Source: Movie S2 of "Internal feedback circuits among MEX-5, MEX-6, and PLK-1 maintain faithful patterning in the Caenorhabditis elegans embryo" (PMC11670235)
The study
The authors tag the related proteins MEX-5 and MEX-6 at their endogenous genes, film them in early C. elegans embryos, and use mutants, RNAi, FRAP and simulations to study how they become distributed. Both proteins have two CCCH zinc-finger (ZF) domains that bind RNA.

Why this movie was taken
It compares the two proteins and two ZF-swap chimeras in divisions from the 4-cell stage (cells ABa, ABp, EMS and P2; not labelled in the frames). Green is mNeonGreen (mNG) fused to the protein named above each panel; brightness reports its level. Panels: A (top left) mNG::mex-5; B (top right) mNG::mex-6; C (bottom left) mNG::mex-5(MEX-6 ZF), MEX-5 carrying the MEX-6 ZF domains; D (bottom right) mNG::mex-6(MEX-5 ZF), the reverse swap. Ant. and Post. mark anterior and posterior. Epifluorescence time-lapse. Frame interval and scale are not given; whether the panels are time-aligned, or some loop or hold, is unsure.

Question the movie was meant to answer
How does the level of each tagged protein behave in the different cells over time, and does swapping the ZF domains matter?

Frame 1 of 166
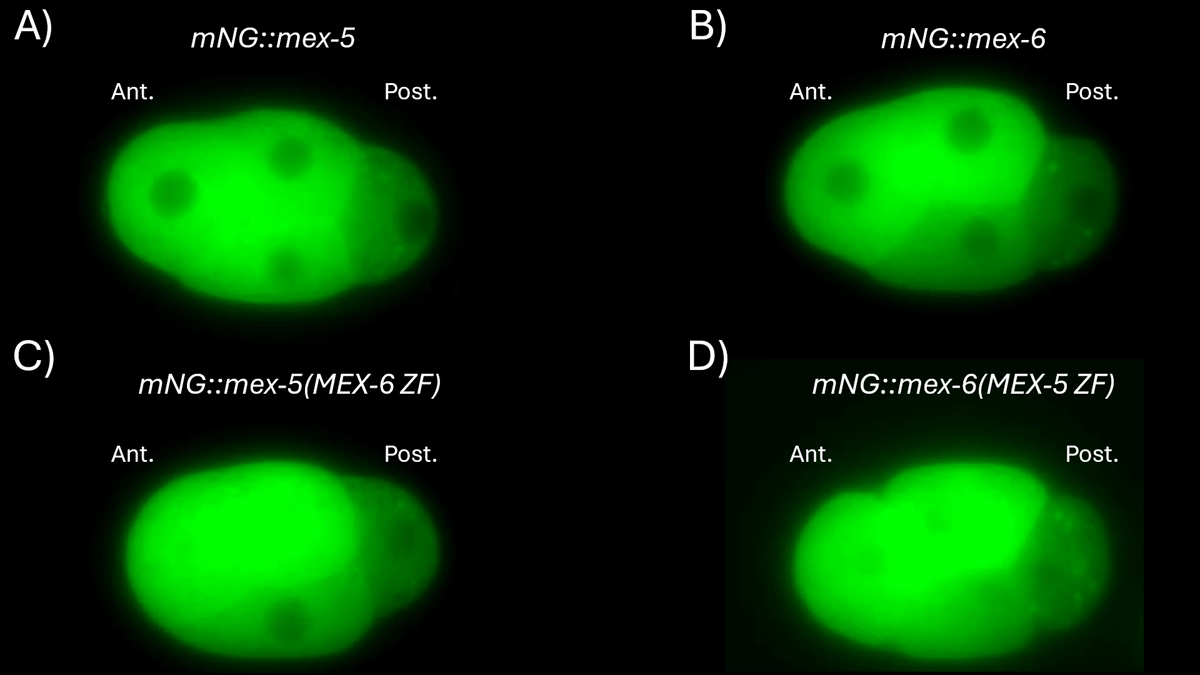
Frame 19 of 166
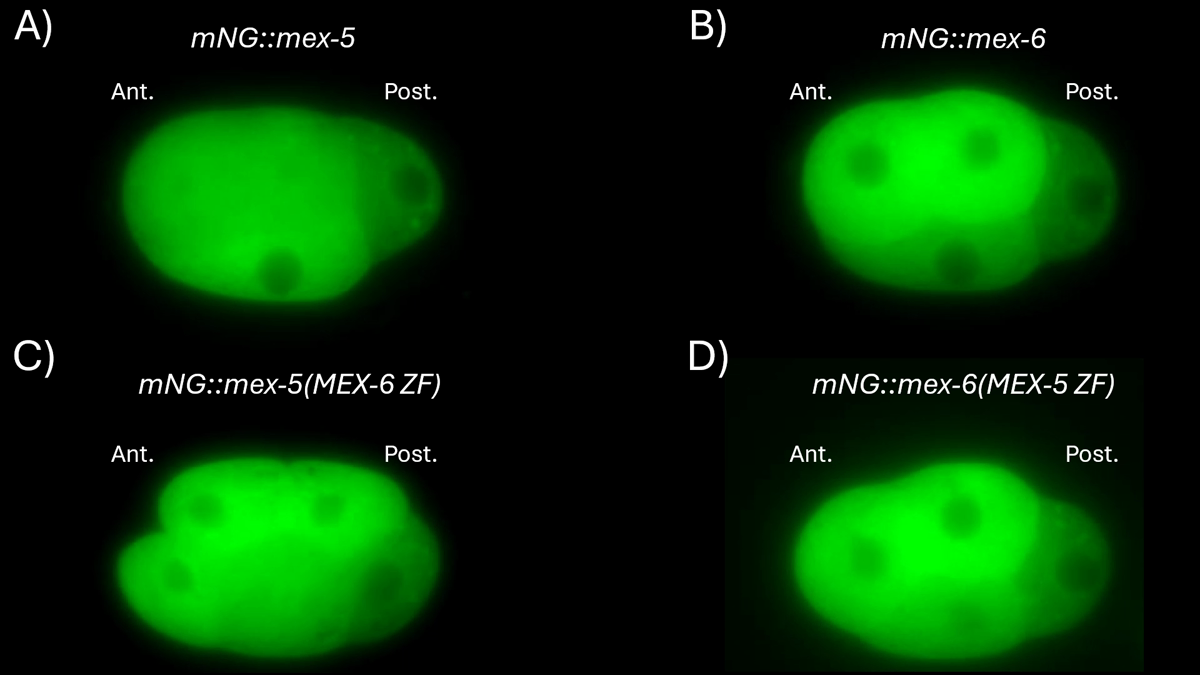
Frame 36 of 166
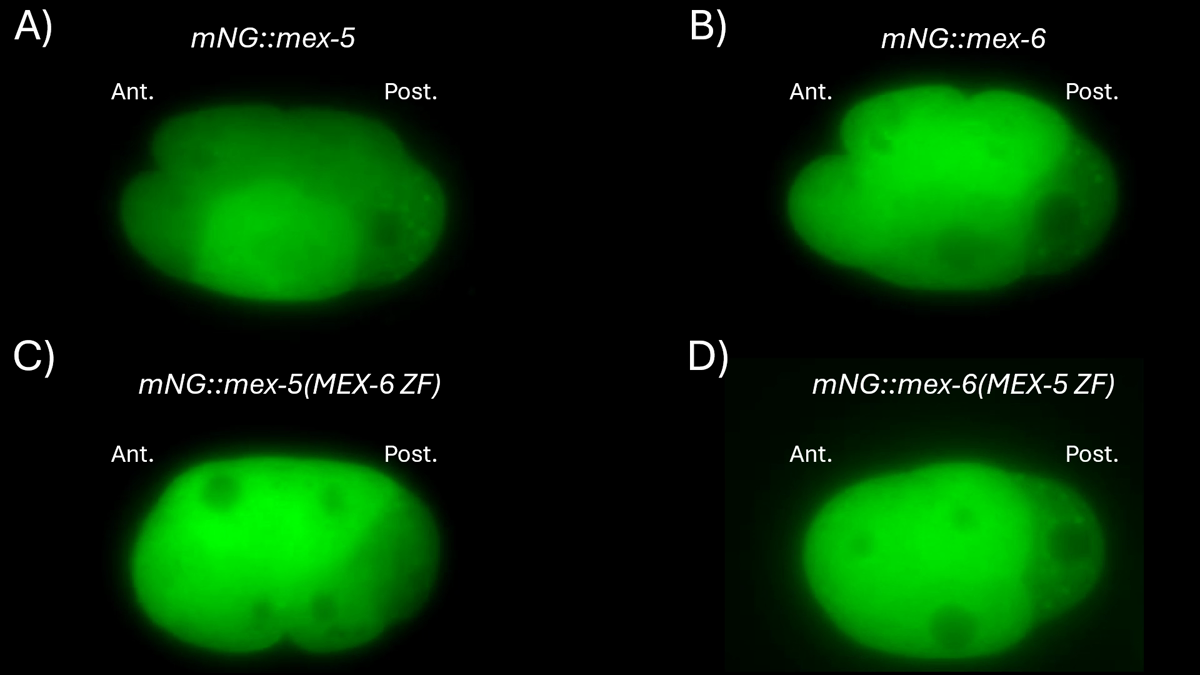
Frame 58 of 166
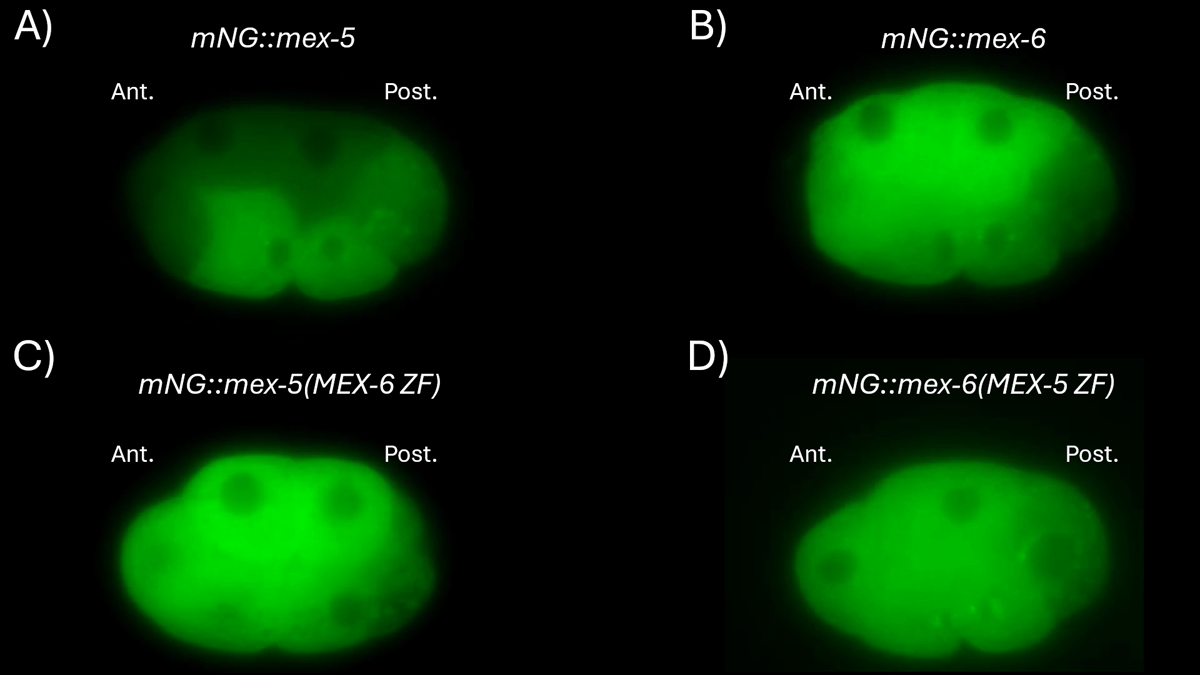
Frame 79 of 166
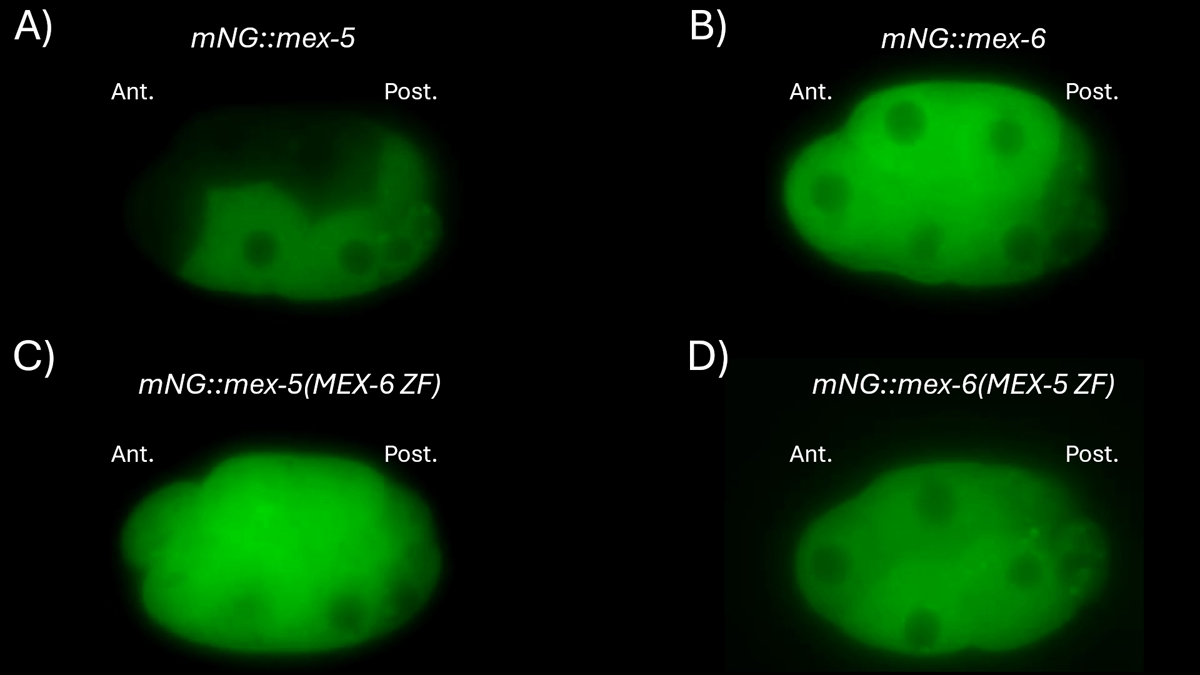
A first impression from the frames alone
Zinc-finger identity sets whether AB clears the protein, independent of division. Seen: both proteins carrying MEX-5's fingers (MEX-5 and the reciprocal chimera) fall in AB below the EMS lineage, with a sharp step at the cell border. Both proteins carrying MEX-6's fingers stay high in AB through two rounds of AB division. In MEX-5 the fall starts before AB cytokinesis. Bleaching, dilution or mitosis alone would not produce this lineage-specific, genotype-specific step. Inference: the fingers contain or control a degradation signal that the two paralogues do not share, although both are thought to be removed from somatic cells (established elsewhere). ZIF-1 is a plausible reader but is not tested here. There is one embryo per genotype.

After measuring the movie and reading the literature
Zinc fingers decide which MEX protein AB clears
In the four worm embryos shown, the two carrying MEX-5's zinc fingers lose the tagged protein from the front (AB) cells and the two carrying MEX-6's fingers do not, as the paper itself reports; the one chimera embryo with MEX-5's fingers in MEX-6 does so later than the MEX-5 embryo.

What could not be tested comes first. There is one embryo per genotype, no zif-1 or cullin depletion, no single-finger swap and no block of division. The only other movie stops at the first division.

Within those limits the observation is real. In 4 of 4 embryos the fate of the protein in AB follows the zinc fingers. AB is dimmer than the EMS lineage in 28 of 28 time points for MEX-5 and 18 of 35 for MEX-6 carrying MEX-5's fingers, against 0 of 38 and 0 of 38 for the two proteins with MEX-6's fingers. By 20 minutes after AB cytokinesis the AB/EMS ratios are 0.07 and 0.41 against 1.31 and 1.26. The split survives moving the boxes and changing display gamma. In the two clearing embryos AB fades faster than EMS, so bleaching is not the cause.

Two phrases need narrowing. 'Independent of division' was never tested: MEX-5 begins to fall before AB divides, but in the chimera AB passes below EMS only afterwards. 'Stay high' is relative, since AB in both MEX-6-finger embryos drifts slowly down towards EMS, and early values there are clipped.

The best explanation is that MEX-5's fingers carry, or are needed for, a somatic degradation signal that MEX-6's lack. That the fate moves with the fingers is seen. That the loss is proteolysis, and that ZIF-1 is the reader, is inferred from PIE-1 (PMC6288838). Because MEX-5/6 also promote ZIF-1 translation, the swaps might change the ligase as well as the substrate.

All of this is in the source paper: the Results state the four outcomes, the Movie S2 legend draws the same conclusion, and Fig. 3F shows stills. I saw no degradation plot in Fig. 3 or the SI passages read.

What remains is small. The paper calls the chimera 'similar' to MEX-5, but in this one embryo AB passes 0.8 of EMS about 11 minutes later. I first thought it also cleared more slowly. Comparing equal stretches of the curve went against that: the ratio falls from 0.85 to 0.45 in 8 minutes for MEX-5 and in 7 for the chimera, or 14 if its raised background is not removed. Only the later start is left, and embryo variation or the higher, clipped starting level could produce it. The finding is real, already reported, and scores low.

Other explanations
1. Bleaching or focus, about 0.02 as cause: AB fades faster than EMS in the same embryo in A and D, while MEX-6 AB fades only about 1.6% per min. May add to the slow decline in all panels.

2. Clipping or display scaling, about 0.03 for the A/D versus B/C contrast (survives gamma 0.5 to 2). For the A versus D rate gap it is a sufficient explanation: the gap reverses with D's background.

3. Dilution or unequal inheritance: fails for MEX-5, which falls in AB before it divides.

4. Locus-specific synthesis: each swap keeps its locus, yet fate moves with the fingers. Finger RNA binding feeding back on its own message is not excluded, about 0.05.

5. Altered ZIF-1 level in chimera strains: MEX-5/6 promote ZIF-1 translation. Possible for C and for the late D, about 0.1 as sole cause in C. Does not readily explain stable MEX-6 in strain B, where MEX-5 should be wild type.

6. Embryo-to-embryo variation: with one embryo each, cannot be excluded for A versus D timing, and only weakly excluded for the whole contrast.

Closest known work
PMC11670235 (source, opened): the same four-way result and conclusion. Left as new: AB/EMS ratios and the later start in one D embryo.

PMC6288838 (opened) is the nearest other paper: ZIF-1 binds PIE-1's first finger and removes it from soma; MEX-5/6 promote ZIF-1 translation; MEX-6 is said to concentrate in somatic cells at 4 cells. Same machinery, no swap, no AB-clearance course in passages read.

PMC4378847 (opened): MEX-5 activation of zif-1 translation wins in anterior cells. Context only.

DeRenzo 2003 known only by citation; PMC5873315 could not be opened.

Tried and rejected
My first draft said the chimera is lost less than half as fast as MEX-5. The matched-ratio test I then ran did not support it, so the claim is withdrawn. The MS-after-AB second wave came from fixed boxes on moving cells and is not relied on. Border steepness was not a discriminator. First cropping cut off embryos, redone. Most literature searches were irrelevant.

